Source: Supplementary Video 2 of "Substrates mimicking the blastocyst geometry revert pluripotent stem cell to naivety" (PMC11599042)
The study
The authors grow mouse and human pluripotent stem cells on laminin-coated polystyrene moulded with thousands of randomly varied microstructures, and test whether local surface curvature affects the cells' pluripotency state (naive or primed). Points on the surface are called BSCR+ if their curvature, in at least one of 18 directions, lies in the range measured in mouse blastocysts (15 to 62 per mm).

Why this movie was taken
It is part of the live tracking of cell position and migration on this substrate. The cells are a mouse induced pluripotent stem cell line (iPS-MEF-Ng-492B-4) with a NANOG reporter-GFP (green), adapted to a primed-like state before seeding. Only cells brighter than a threshold set on flat control substrate are shown (NANOG-GFP-high, counted as naive); other cells are not visible. Dashed yellow lines outline BSCR+ areas. Images are maximum projections of confocal stacks, one per 90 min, from 36.0 to 73.5 h (day 1 to day 3); single panel. Scale bar 100 µm.

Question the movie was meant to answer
Where are NANOG-GFP-high cells relative to the outlined areas over time, and do they move within, into or out of them?

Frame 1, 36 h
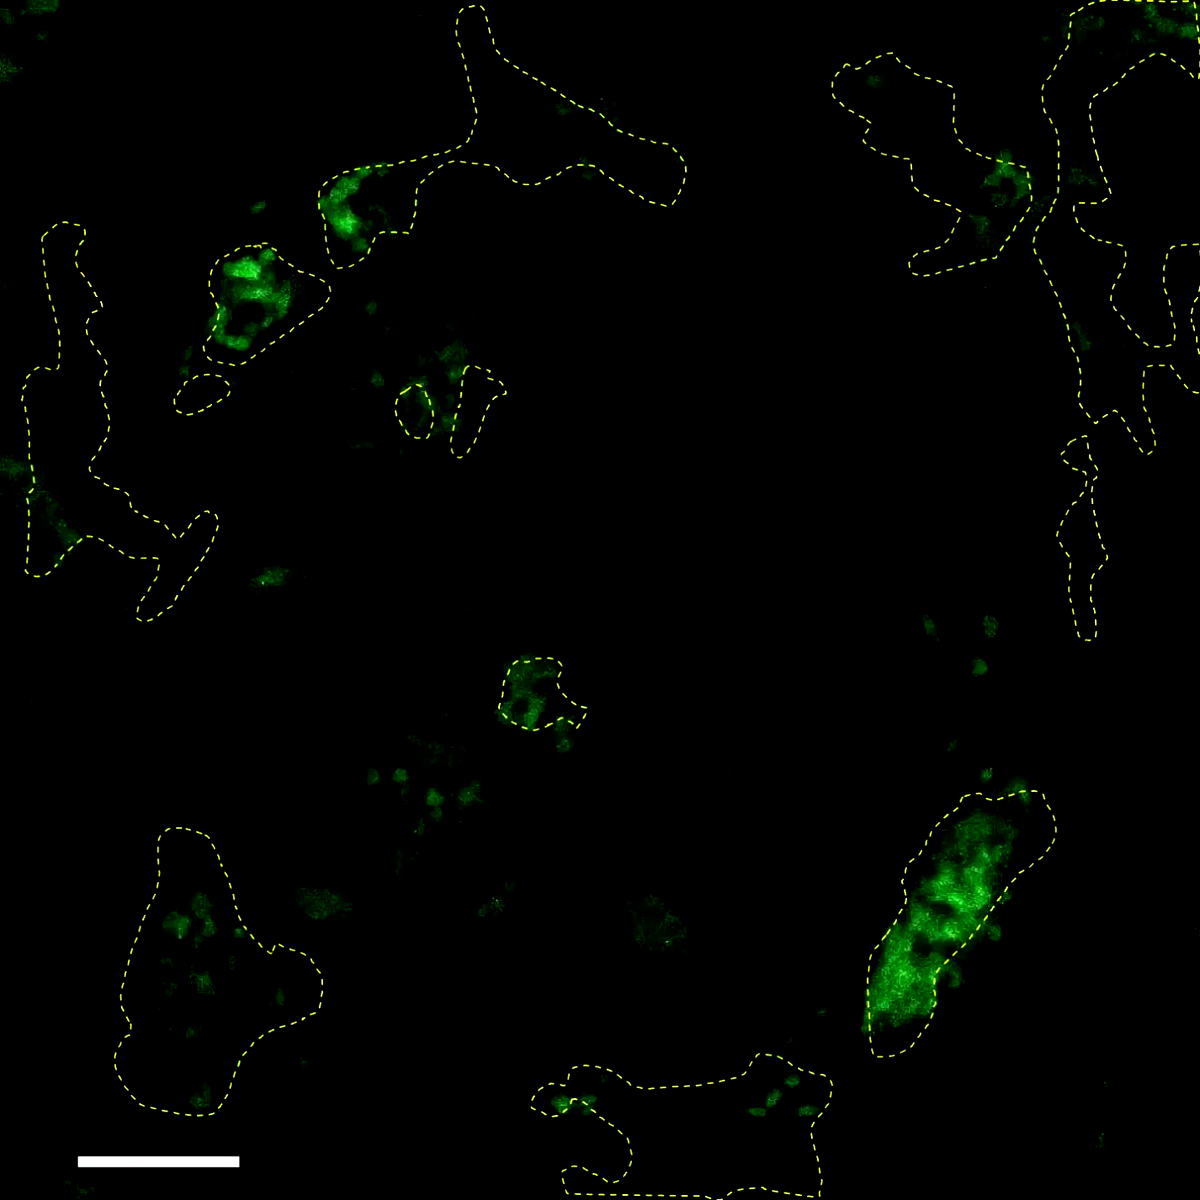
Mouse iPS cells, pushed toward a primed-like state before seeding, are growing on laminin-coated polystyrene that offers them different local curvatures. NANOG works with OCT4 and SOX2 to sustain naive pluripotency and falls as cells become primed, so a bright NANOG-GFP signal suggests that a cell has kept or regained naive-like expression. GFP can outlast promoter activity, so losses may be reported late. Mouse naive cells typically pack into compact, E-cadherin-bound colonies, and curvature could act on such cells through adhesion, actomyosin tension and crowding. The movie asks whether these cells stay in, enter or leave the blastocyst-like BSCR+ areas.

At 36 h, NANOG-high cells are already unevenly distributed: about three-quarters of the positive area lies inside outlines that cover only about one-sixth of the field. The largest group forms a colony about 165 µm long that fills two-thirds of one elongated BSCR+ area, with small lobes already over one long side. Smaller bright clusters occupy two neighbouring areas, and a dimmer one fills over half of a small pocket. Outside the outlines, positive cells are mostly dim, single or in loose groups. Curvature does not guarantee high NANOG, however, since several large BSCR+ areas are almost empty or hold only dim, scattered cells. Those areas, and the dark gaps within colonies, may hold NANOG-low cells or none. One frame cannot separate local induction from migration, selective survival or proliferation.

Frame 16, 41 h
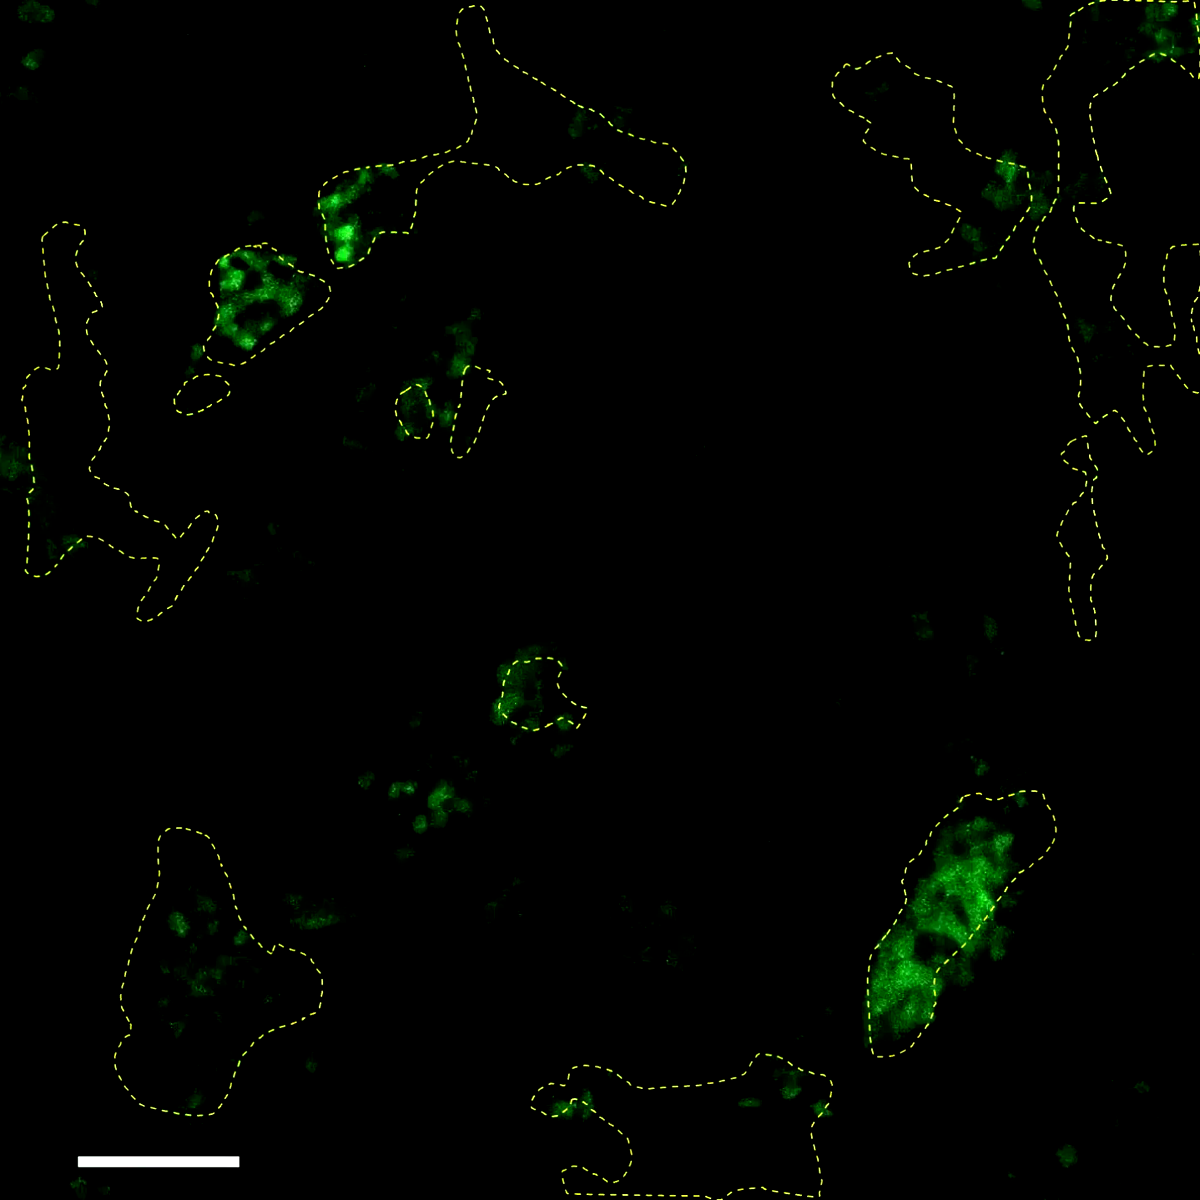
The NANOG-high colonies hold their positions over these 4.5 h while their cells rearrange inside them. In the compact colony next to the branched BSCR+ area, dark gaps open and shift and the brightest patch breaks up, yet the colony stays within its outline, as expected if cell-cell adhesion holds it together while cells exchange neighbours; divisions may contribute. Confinement is not strict: positive area past one long side of the elongated colony roughly doubles, to about 1,050 µm² and 20 µm from the outline, while the positive area inside changes little. That fits slow outgrowth or brightening of resident cells there. The pocket's group, which already touched its edge, spreads further over it as its centre dims.

Outside, two isolated groups fade to scattered specks, one mostly by 38 h and the other by 39–41 h. That is fast for stable GFP turnover, so dispersal, death or a small drop below the display threshold is more likely than NANOG shutdown alone. Another outside group, near the pocket, persists and grows, so high NANOG does not strictly require BSCR+ curvature. No clear entry into an empty area is visible.

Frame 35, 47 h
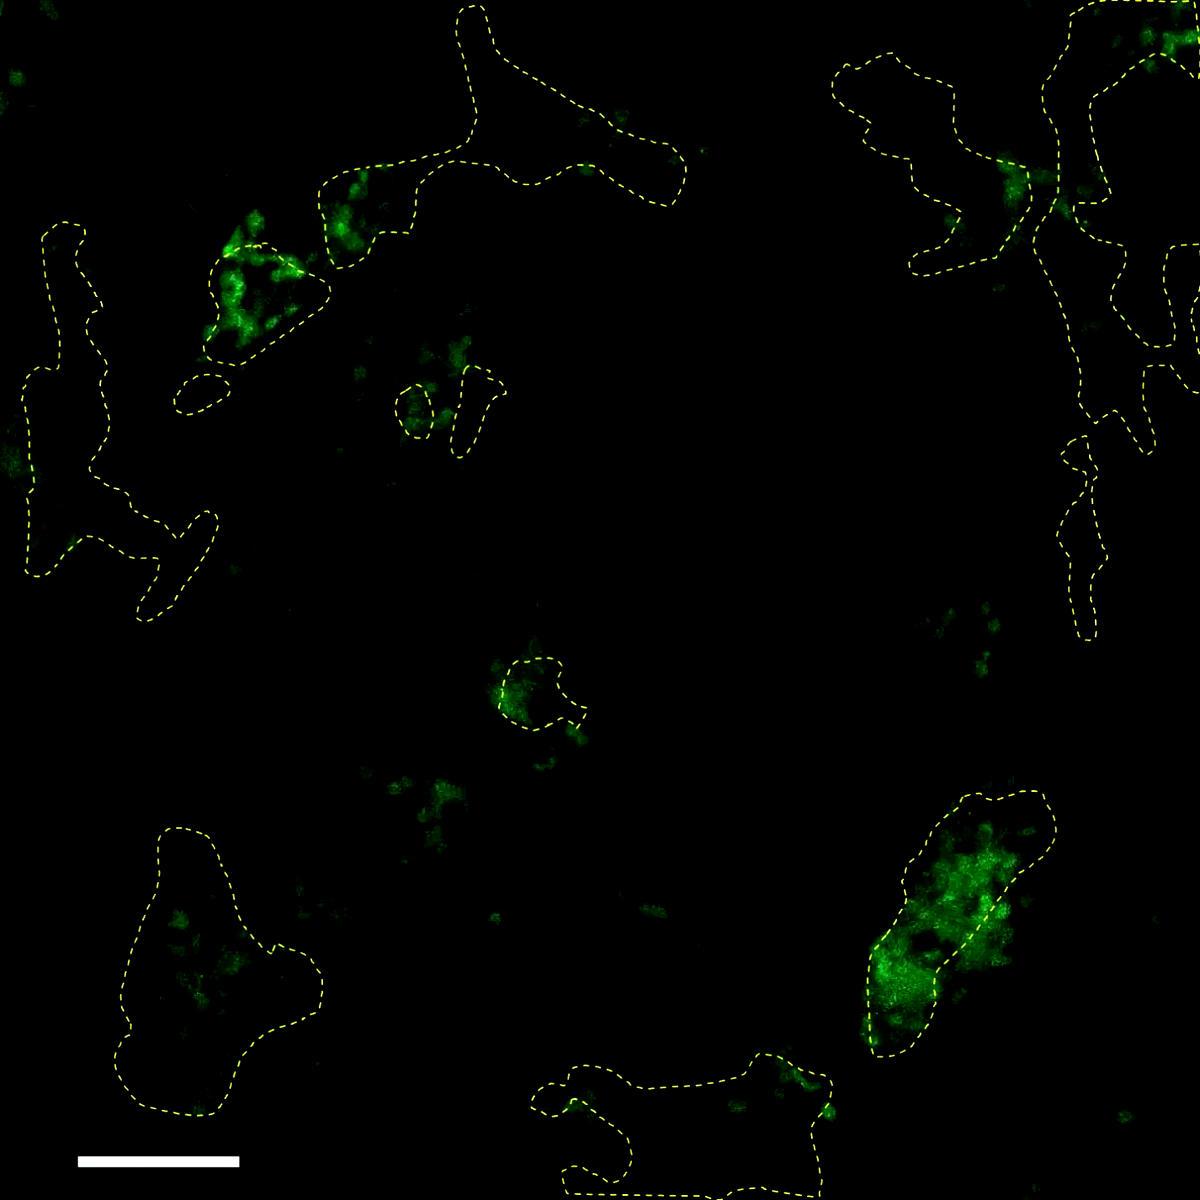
NANOG-high cells are now spilling out of the compact colony beside the branched area, so its earlier containment was only temporary. From about 44 h a bright group gathers at the colony's upper border, and by 47 h it reaches roughly 20 µm beyond the outline, one or two cell widths. Its continuity with the colony suggests slow collective outgrowth, pushed by crowding or division, although faint cells already outside may also have brightened. These cells stay bright, so leaving BSCR+ curvature does not switch the reporter off within a few hours.

Meanwhile the colony's interior gaps merge, leaving a broken rim of positive cells. Interior cells may have moved outward, died or dropped below threshold, or a cavity may have opened.

The elongated colony also spreads further past its long side, and the pocket's signal shifts toward and over one edge. The branched area's cluster loses its brightest patches, but signal dips across the field after 43 h, so modest fading elsewhere is weak evidence of NANOG loss.

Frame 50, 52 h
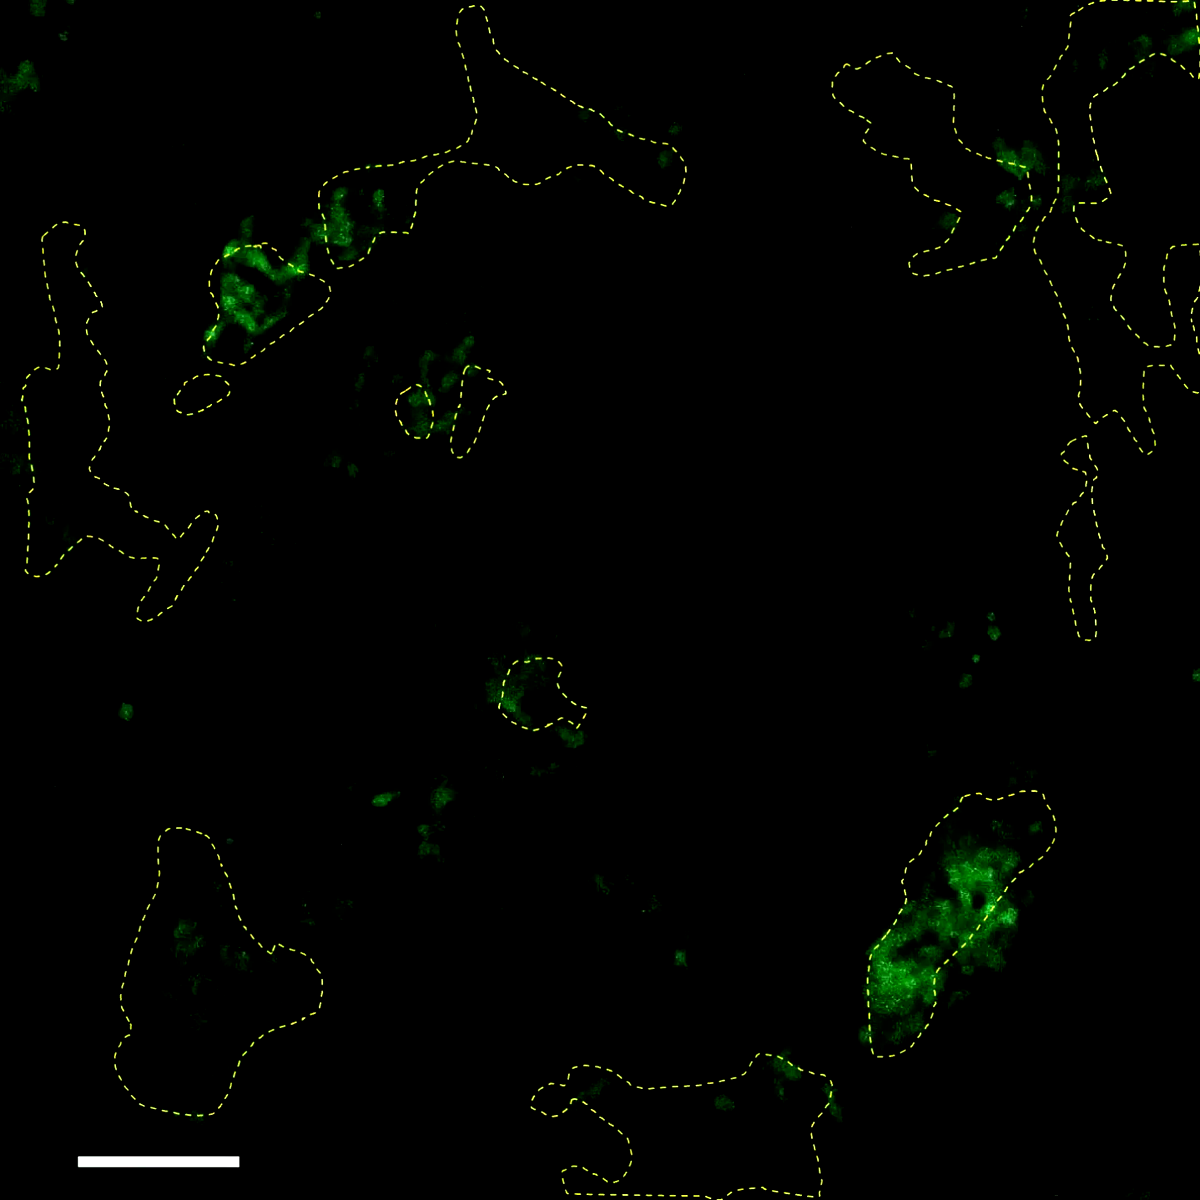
Positive cells now link two neighbouring BSCR+ groups. A strand runs from the compact colony's near corner across the unoutlined gap to the branched area's cluster, and is almost continuous by 52 h. Collective migration or division could build it, but cells already in the gap may also have risen above threshold, so exchange between the areas is not shown. The colony's upper outgrowth dims and stops advancing, so spreading is not steadily outward.

Signal also returns to this colony's interior, where a bright mass forms beneath a dark band. This weakens the idea of a stable cavity and favours cells rearranging or fluctuating around threshold. The elongated colony keeps its overhang without clear further advance; one internal gap persists and a second, roughly cell-sized, opens by 52 h, consistent with neighbour exchange or local cell loss.

The pocket brightens at 49–50 h, then fades. Isolated positive cells newly appear outside BSCR+ areas, through migration or reporter upregulation.

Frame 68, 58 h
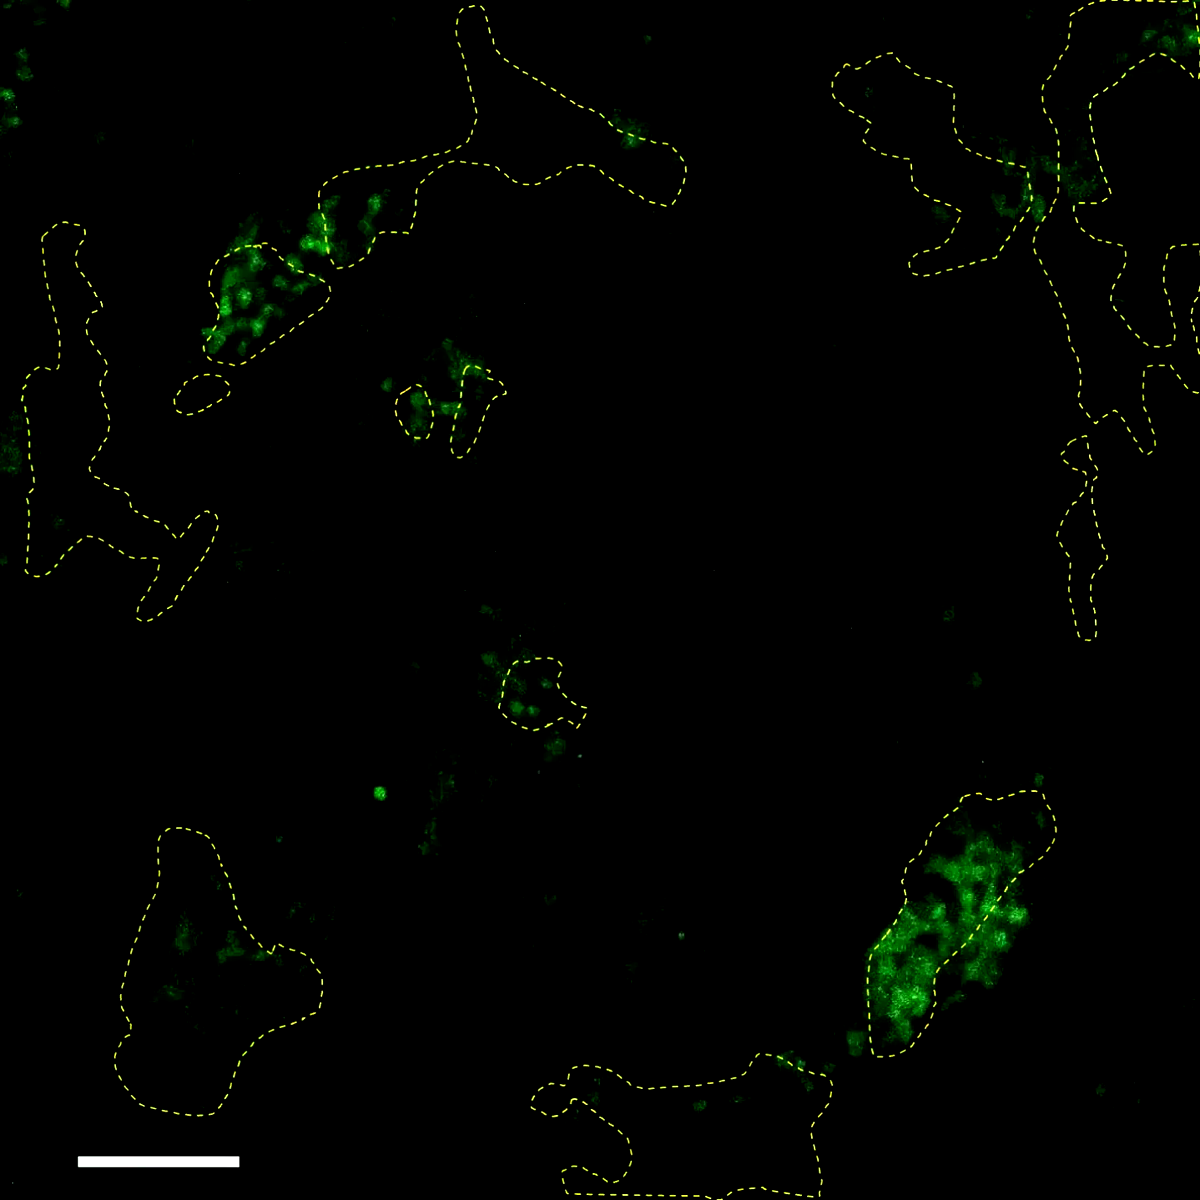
NANOG-high cells in the compact colony are resolving from continuous masses into separate, roughly cell-sized units scattered through their BSCR+ area. Cells may be rounding up, loosening contacts or mixing with neighbours now below threshold; the reporter alone cannot tell these apart. The strand to the branched area thins beside this colony, leaving a bright cluster at the branched area's corner, so the link was a changing bridge rather than a steady stream.

The elongated colony's newer gap closes by 55 h, but wider ones open by 57–58 h and make it net-like, again favouring local turnover in position or expression. Its overhang grows by about a third. Beside its lower tip, a cell-sized unit that sat on the outline at 50–53 h lies about 8 µm outside it from 55 h, one of the clearer exits.

Positive cells gather at the previously nearly empty hook-shaped area and overlap its top edge from 54–55 h, a possible entry; by 57–58 h a thin strand also reaches its side from the neighbouring oval area. In the pocket, discrete positive cells reappear inside by 57–58 h, so its earlier outward shift was not lasting. Several isolated cells outside fade, while one becomes rounder and brighter. It stays round for at least 3 h, longer than the roughly 45 min of mitosis in mammalian lines including mouse ES cells [PMC5077699], so detachment or death is more likely than division.

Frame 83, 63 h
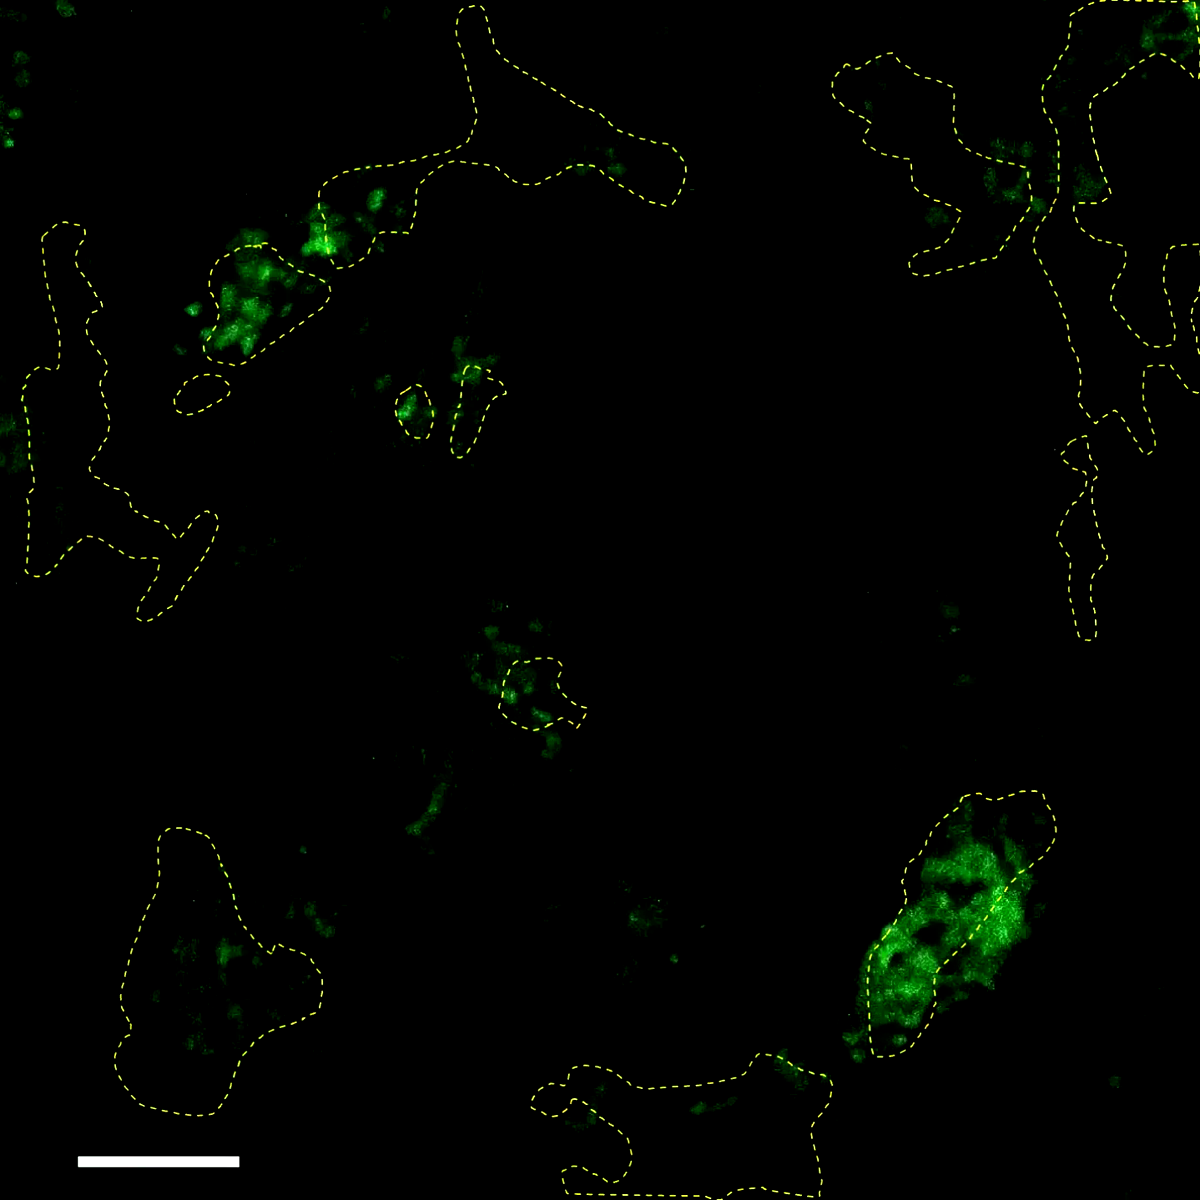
The elongated NANOG-high colony is filling out mainly on its overhanging side. Positive area beyond that long side grows by about a quarter, to roughly 2,100 µm², and becomes as bright as the cells inside. Its gaps do not simply close: a wide slit crosses the upper part by 61 h, and three enclosed gaps of about 100–160 µm² remain at 63 h. Growth, spreading or rising reporter in dim resident cells could each do this, and signal rises across the field at the same time. The overhang has now persisted for many hours, so NANOG-high expression can apparently be maintained just outside BSCR+ curvature, perhaps through contact with the colony. The unit beside the lower tip drifts further, to about 14 µm from the outline by 61 h, before reaching the colony's newly spreading margin. Positive cells also cross the opposite side by a few micrometres and extend faintly into the area's empty upper end.

The compact colony's scattered units dim at 59 h, then regroup into brighter clusters; by 63 h a bright cell sits just outside it, a possible exit. The strand between the oval and hook-shaped areas breaks up. The rounded isolated cell is still present at 59 h but gone by 61 h, with no bright daughters visible nearby, as expected for death or detachment. A faint group appears outside the outlines from 61 h, at the very place where one faded around 39–41 h, so resident cells re-crossing the threshold are at least as likely as new arrivals.

